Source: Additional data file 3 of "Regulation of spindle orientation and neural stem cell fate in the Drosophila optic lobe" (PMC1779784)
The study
The authors use molecular markers, live imaging and marked clones to study two kinds of progenitor in the larval Drosophila optic lobe, neuroepithelial cells and neuroblasts, and ask how division mode and spindle orientation relate to cell identity.

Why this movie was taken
It is part of the basic description of how progenitors divide in normal brains, here a neuroblast of the outer proliferation centre (OPC). A late third-instar larval brain was dissected and kept in culture medium for confocal imaging. The driver GAL4 c855a expresses two markers in OPC progenitors: Pon-GFP (green), a tagged Partner of Numb protein used to follow protein distribution at the cell cortex, and H2B-mRFP1 (red), a histone that marks chromatin. Single panel, 45 frames. Scale bar 10 µm. The printed clock runs from 00:00:00.000 to 14:40:00.000; its units are not explained, and the frame interval is not stated (evenly spaced frames would be 20 clock units apart, possibly seconds rather than minutes).

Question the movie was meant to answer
Where is Pon-GFP during division of an OPC neuroblast, and how is it distributed between the daughter cells?

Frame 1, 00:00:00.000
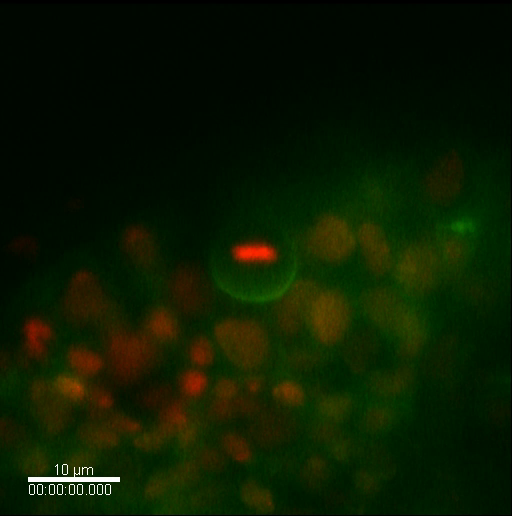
The outer proliferation centre builds the optic lobe from neuroepithelial cells and neuroblasts. A neuroblast normally divides unequally, renewing itself while budding off a smaller ganglion mother cell that goes on to make neurons or glia. In other neuroblasts, apical Par proteins and aPKC restrict Miranda, Numb and their adaptor proteins to the opposite cortex, and the spindle lines up with that axis so that cytokinesis delivers these fate determinants to one daughter. Pon is the adaptor that helps localise Numb, so Pon-GFP reports this cortical polarity, while H2B-mRFP1 shows the stage of mitosis. The movie asks whether an OPC neuroblast segregates Pon this way.

One neuroblast at the brain surface, about 9–10 µm across, is already in metaphase and polarised. Its chromosomes form a compact plate seen edge-on, and Pon-GFP forms a crescent on the cortex facing the brain interior, strongest at the deep pole and fading up the sides; the outer cortex is barely detectable. The plate lies parallel to the crescent, so the unlabelled spindle probably points straight at it, predicting inheritance by the inner daughter. Most neighbours have rounded interphase nuclei, many with diffuse Pon-GFP overlapping the histone and no crescent. The smaller, brighter nuclei deeper in are possibly progeny of earlier divisions.

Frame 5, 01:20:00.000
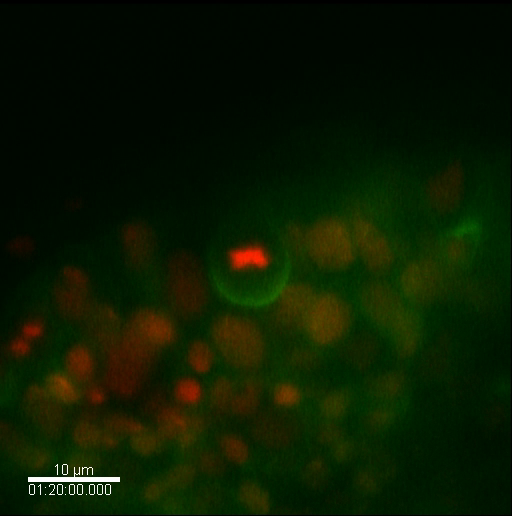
The neuroblast stays polarised while its chromosomes appear to be at the metaphase–anaphase transition. The straight plate becomes bowed and uneven, then shorter and thicker along the presumed spindle axis, with notched ends. This would fit sister chromatids starting to part after cohesin cleavage, but two separate sets are not yet resolved, so a plate rocking or tilting on the spindle remains possible. Pon-GFP holds its crescent on the inner cortex, perhaps slightly stronger at the deep pole, and the plate still faces it. Polarity and division axis have therefore stayed aligned up to this point.

A second mitotic cell, cut off by the edge of the view and deeper in the tissue, is arranging its condensed chromosomes. Its irregular clump draws out into a bar about 4 µm long, nearly the length of the neuroblast's plate, and the bar then thins in the middle into two masses about 2 µm apart. The masses lie along the bar's own length, whereas sisters would part across it, so congressing prometaphase chromosomes or a tilted plate fit better than anaphase. Its identity is unmarked and it has no clear Pon crescent.

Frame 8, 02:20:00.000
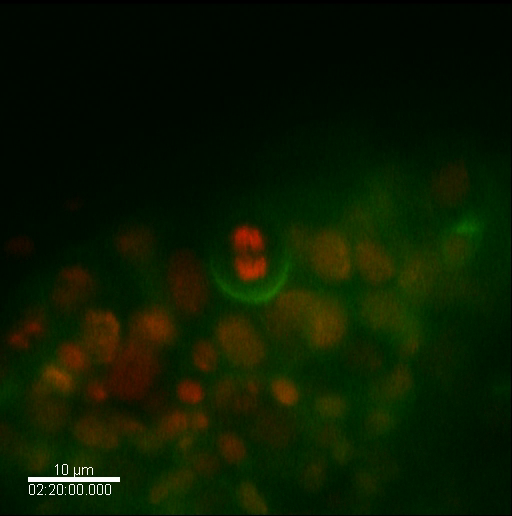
The neuroblast has entered anaphase, so cohesin has presumably been cleaved and the spindle is pulling sister chromatids apart. H2B-mRFP1 shows the thickened plate opening into two still-connected sets, then two nearly separate masses about 3.4 µm apart, each narrower than the plate. This settles the earlier doubt: clear separation came only after 01:40, so 01:20 was late metaphase or anaphase onset at most. At 20-second intervals the sets part at roughly 5 µm/min in this first step, plausible for anaphase; 20-minute intervals would be far too slow.

The chromosomes move almost straight along the polarity axis, with one set approaching the Pon-GFP crescent. Pon stays on the inner cortex, with no clear spread to the outer side, so polarity persists through anaphase onset. No furrow is visible yet, so neither unequal cytokinesis nor Pon inheritance is shown.

The edge cell's two chromatin masses dim and then partly recover without moving apart, which is not how anaphase sisters behave. Its chromosomes are probably still in prometaphase or metaphase and shifting through the focal plane.

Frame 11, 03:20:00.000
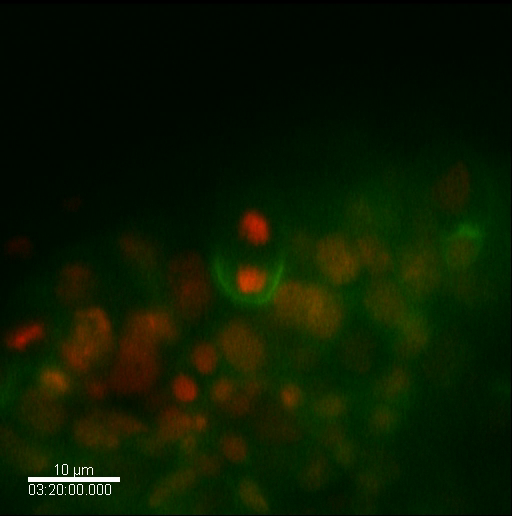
The neuroblast is now in late anaphase, and its Pon domain is being gathered around one chromosome set. H2B-mRFP1 shows the two sets moving from about 3.4 to nearly 6 µm apart, slowing from about 3 to 2 µm/min if frames are 20 seconds apart, with both shifting outward from the midzone. Each compacts into a rounded mass of similar size. The motors driving this are unlabelled, but continued separation probably includes spindle elongation.

Pon-GFP remains confined to the inner side. Its crescent narrows and its arms steepen into a U cupping the inner chromosomes, ending near the level midway between the sets. This suggests that the inner cortex is being reshaped before or during early furrowing. A cut here would give nearly all detectable Pon to the inner daughter, but no clear cleft is visible yet.

The edge cell's two masses join into one continuous, brighter bar about 3.7 µm long, which fits a metaphase plate seen edge-on. No Pon crescent faces it.

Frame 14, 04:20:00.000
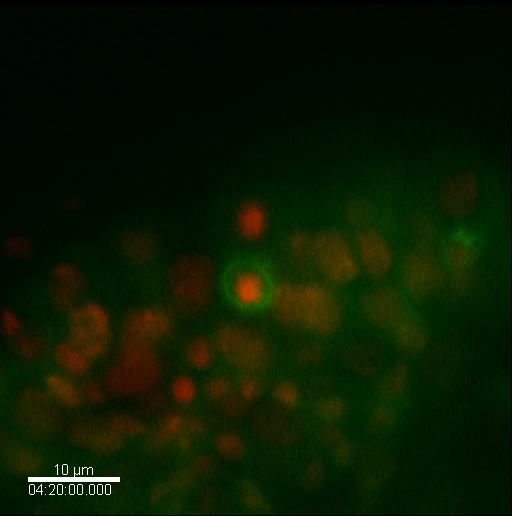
The neuroblast is undergoing cytokinesis, and its furrow is separating off a small inner daughter that takes nearly all the detectable cortical Pon. The arms of the Pon-GFP U first draw closer together, then curve inward between the chromosome sets and meet as a ring about 5.5–6 µm across around the inner set. An unlabelled actomyosin ring probably drives this constriction. Pon on the side facing the sister was probably carried in with the furrow or spread along the new membrane. The outer set has no detectable Pon rim. Its cell outline is invisible, but a mother of 9–10 µm implies a larger outer daughter, probably the renewed neuroblast. Abscission cannot be judged.

H2B-mRFP1 shows the sets moving from about 6 to 7.5 µm apart, more slowly than before, while remaining compact, which fits late anaphase to telophase.

The edge cell enters anaphase: its chromatin bar opens and then parts across its long axis into two masses about 3.3 µm apart. This confirms that the bar was a metaphase plate. The inner mass is already much dimmer, so the spindle is probably tilted out of the focal plane.

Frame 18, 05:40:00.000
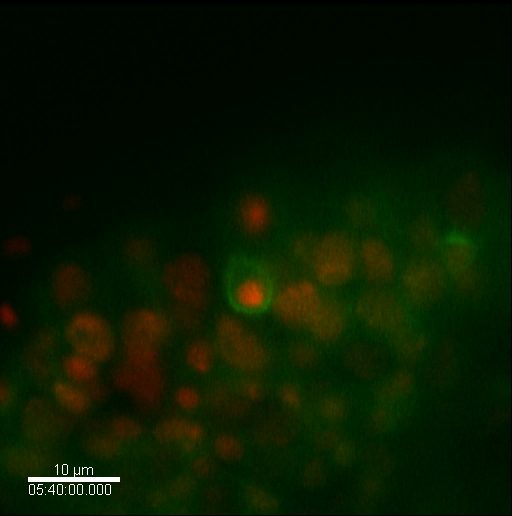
The neuroblast is moving through telophase with its Pon still segregated: the inner daughter holds nearly all the detectable cortical signal, and no Pon rim appears around the outer set. The H2B-mRFP1 masses move from about 7.5 to nearly 9 µm apart, more slowly than in anaphase. The inner set stays compact and settles near the deep pole of its cell. The outer set becomes dimmer and softer-edged, perhaps through early decondensation, though drift out of focus would look the same.

The Pon-GFP ring lengthens along the division axis and narrows to about 5 µm. Its deep rim stays distinct, while the sister-facing rim fades and diffuse signal appears between it and the chromosomes. Some Pon may be leaving the cortex, or the new membrane may be tilting through the focal plane. Abscission remains unresolved.

Elsewhere, an irregular Pon patch sharpens into an arc on the outer side of a small nucleus, possibly marking a recent daughter–sister contact.

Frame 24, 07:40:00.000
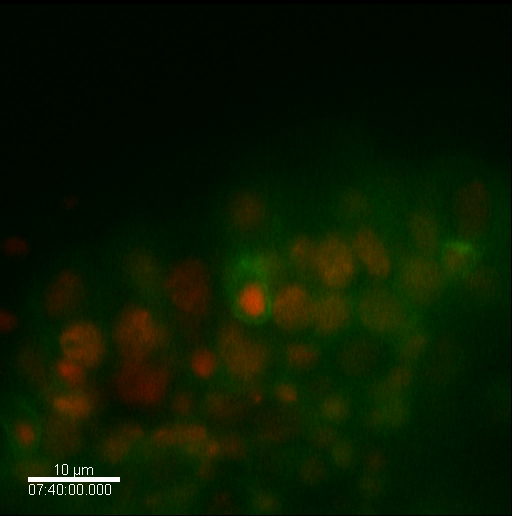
The division is passing from late telophase toward interphase, and Pon-GFP still stays with the inner daughter, though its distribution there is changing. The rim hugging the inner nucleus narrows to about 4 µm and weakens at the deep pole, while signal gathers into a diffuse patch on the side facing the sister. The cell also stretches along the division axis to about 7 µm. Pon may be leaving the deep cortex and collecting near the new contact, but a membrane tilted through the focal plane could look similar. No Pon rim appears around the outer daughter.

The outer daughter's H2B-mRFP1 becomes broader and much dimmer, while the inner chromatin stays bright and only slightly enlarges. This suggests earlier decondensation in the outer daughter, although deeper nuclei also fade in and out, so focus drift contributes. The nuclei now lie almost 10 µm apart.

The other small cell's outward-facing Pon arc softens into a cap, a similar arrangement consistent with a recent daughter. At the edge of the view, a third small cell moves in with a compact nucleus inside a faint Pon ring, so it may be another recently born daughter, though its mother is not seen. The dividing edge cell keeps only one visible chromatin mass, which fades, so its division cannot be followed further.

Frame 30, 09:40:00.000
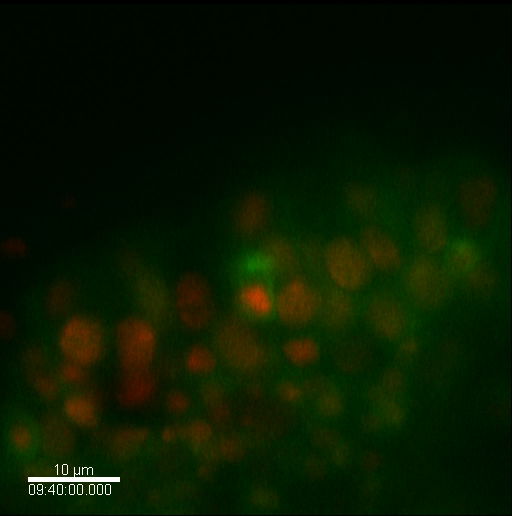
The inner daughter, probably the ganglion mother cell, keeps nearly all the detectable Pon-GFP but now concentrates it on the side facing its sister. The rim beneath its nucleus is still distinct until about 08:20, then fades to a trace, while the diffuse patch tightens and brightens into a short band, still joined to the nuclear region by faint side walls. The band lies nearer the inner nucleus than the outer one, which fits retention near the new contact. Because the band brightens while the cell's total in-plane Pon does not fall, loss from the deep pole alone does not explain the change; Pon moving along the cortex, or a contact membrane coming into the focal plane, remains possible.

The outer daughter still has no Pon rim, and its chromatin stays dim and diffuse. The inner chromatin remains bright and compact, becoming a tilted oval. The nuclei reach their greatest spacing, about 9.9 µm, at 08:20–09:00 and then come back to about 9.2 µm, so spindle-driven movement has probably ended.

The other small cell's Pon cap and the edge daughter's Pon ring both blur into weak halos. Deeper nuclei also change shape and brightness together, suggesting tissue or focus drift.

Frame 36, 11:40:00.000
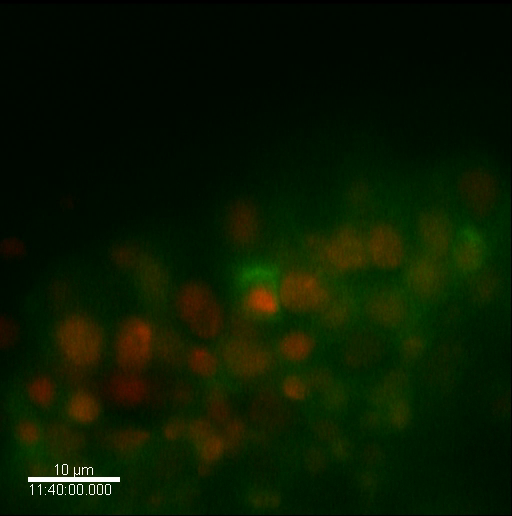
The inner daughter keeps Pon-GFP concentrated at its sister-facing side, and this domain now looks more like cortex. The compact patch flattens and widens slightly, from about 3.4 to 3.8 µm, forming a shallow arch whose faint side walls continue down around the nucleus. This strengthens the idea that Pon lines the membrane near the new contact. Only a variable trace remains at the deep pole, so Pon persists after division with its crescent effectively reversed, by redistribution or selective loss.

The outer daughter's nucleus becomes clearer from 10:00, as an oval of about 4 by 2.6 µm beside an inner nucleus that stays near 3 by 2.2 µm and much brighter. The size difference therefore persists when the outer nucleus is better seen, which favours real expansion and decondensation over blur alone. In central-brain neuroblasts the renewed neuroblast's nucleus likewise grows while its histone signal weakens and the ganglion mother cell's nucleus stays small [PMC8491657]. The outer daughter still has no detectable Pon rim.

The arch draws slightly closer to the inner nucleus and the nuclei go from about 9.2 to 8.6 µm apart, mostly in one step at 10:00, so a focus or tissue shift contributes alongside any relaxation after telophase. The other small cell's weak halo resolves again into an outward-facing cap, so its earlier spreading was probably largely a focus effect.

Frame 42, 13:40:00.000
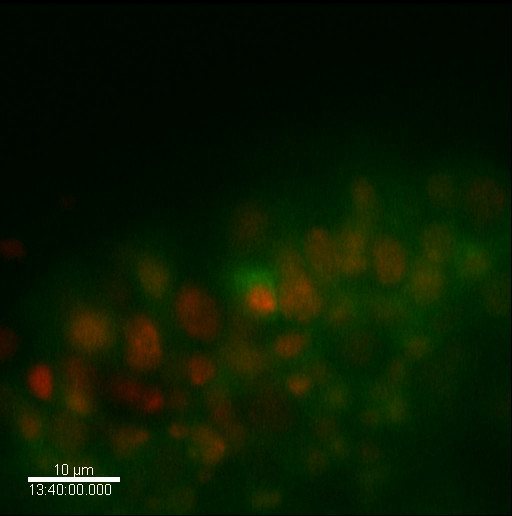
The inner daughter still holds nearly all the detectable Pon-GFP, on the side facing its sister, but the domain is losing its sharp cortical form. The arch is crispest around 12:20, then thickens and blurs into a broad patch that reaches the inner nucleus by 13:40. Pon may be coming off the cortex into the cytoplasm as mitotic polarity is dismantled. Equally, the contact membrane may be tilting or leaving focus, because neighbouring nuclei appear, fade and change outline over the same period.

The outer daughter still shows no Pon rim, so the unequal inheritance persists despite the blurring. Its chromatin stays clear until about 12:20 and then becomes fainter and more diffuse, in step with the blurring of Pon, while the inner chromatin stays bright and compact at about 3 µm. Further decondensation in the outer daughter is plausible but inseparable from defocus. The nuclei draw slightly closer, from about 8.6 to 8.2 µm, through continued repacking or tilt.

The other small cell's Pon cap fades again into a weak halo, so it gives no firm second example of this arrangement.

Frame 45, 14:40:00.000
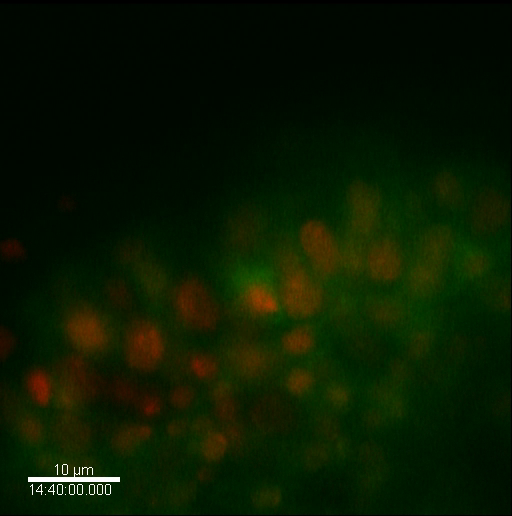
The inner daughter, probably the ganglion mother cell, ends the movie still holding nearly all the detectable Pon-GFP, now mostly as a fading, diffuse patch. The patch, still between its nucleus and the sister's, loses contrast gradually, but a thin wall of Pon remains along the side next to the large neighbouring nucleus, so some Pon is still cortical. Partial release into the cytoplasm as mitotic polarity is dismantled would fit; in other larval neuroblasts, fate determinants leave the cortex well after the daughter nuclei have formed [PMC8491657]. Focus drift is at least as likely a contributor, because the inner chromatin dims a little too and neighbouring nuclei change outline.

The inner nucleus goes from a compact oval to a wedge tapering away from the patch, perhaps squeezed by the large nucleus beside it. The outer daughter's chromatin is barely detectable, and it never shows a Pon rim. The nuclei are about 7.5–8 µm apart, but the outer one is now too faint to tell whether they are still moving.

Overall, this neuroblast aligned its division with a deep Pon crescent and segregated Pon to the inner daughter. Daughter fates and Pon's later loss from the cortex remain unproven.

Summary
An OPC neuroblast divides unequally by confining Pon to one side of its cortex, aligning chromosome segregation with that side and placing the furrow so that one daughter receives it. At 00:00 the neuroblast was in metaphase, with its plate parallel to a Pon-GFP crescent on the inner cortex. Sister chromatids clearly separated between 01:40 and 02:20, and by 03:20 a Pon cup surrounded the inner set. From 03:20 to 04:20 the cup closed into a ring around a small inner daughter, probably the ganglion mother cell; the outer daughter, probably the renewed neuroblast, showed no Pon rim. The nuclei reached almost 10 µm apart by 08:20, then came closer. Pon faded from the inner daughter's deep pole, lay mainly on its sister-facing side by 09:40–11:40, and blurred by 14:40, through cortical release or focus drift, with a thin side wall remaining. The anaphase speed suggests that the printed clock's 20-unit steps are seconds, making the movie about 15 minutes long; neuroblasts in the companion movies, whose clocks read in minutes, divide at a similar pace.

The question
The movie answers clearly for this one division. Pon-GFP forms a crescent on the inner cortex in metaphase (00:00), stays there through anaphase (02:20–03:20), and encircles only the inner daughter during cytokinesis and telophase (04:20–05:40). That daughter holds nearly all the detectable cortical Pon, and the outer daughter shows no rim through 14:40. The answer is partial beyond this: crescent formation precedes the movie, the outer daughter's outline is invisible, its signal fades late, and a single plane cannot rule out a little Pon there. Another small cell with a Pon ring enters the view at 05:40–07:40, but its division is not seen. Daughter fates, endogenous Numb and how typical this division is are not shown.

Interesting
1. Pon in the inner daughter shifts from the deep pole to the sister-facing side (05:40–11:40). The sister-facing band brightens without a fall in total in-plane Pon, so deep loss alone is not enough; Pon could relocate to the new contact, or the contact could turn into focus. A neuroblast in the companion neuroepithelial movie shows the same order (cup, ring, sister-facing patch); the one in the other companion movie shows no comparable patch. I am fairly sure of the shift, not of its cause. In central-brain neuroblasts the midbody stays at this contact, which helps orient the next division [PMC6138640]. Photoconvertible Pon with membrane and midbody markers, in 3D, would test whether Pon moves there.

2. The outer daughter's chromatin becomes broad and dim while the inner daughter's stays compact (07:40–14:40). At 10:00–12:20, when the outer nucleus is clearest, it is about 4 by 2.6 µm against 3 by 2.2 µm. In central-brain neuroblasts the renewed neuroblast's nucleus grows and its histone signal weakens while the ganglion mother cell's stays small [PMC8491657]. Confidence is moderate for the size difference and low for the dimming, because focus drifts. Z-stacks measuring nuclear volume and total H2B, with a nuclear-envelope marker, would test it.

3. A second mitotic cell at the edge of the view forms a metaphase plate (03:20) that parts by 04:20 without a clear Pon crescent. It could be a ganglion mother cell dividing without strong Pon asymmetry, but its plate is nearly as long as the neuroblast's, so it could also be a neuroblast whose crescent is out of plane. Anaphase onset is well supported; identity and lack of asymmetry are uncertain. 3D imaging with Prospero and Deadpan staining would help.

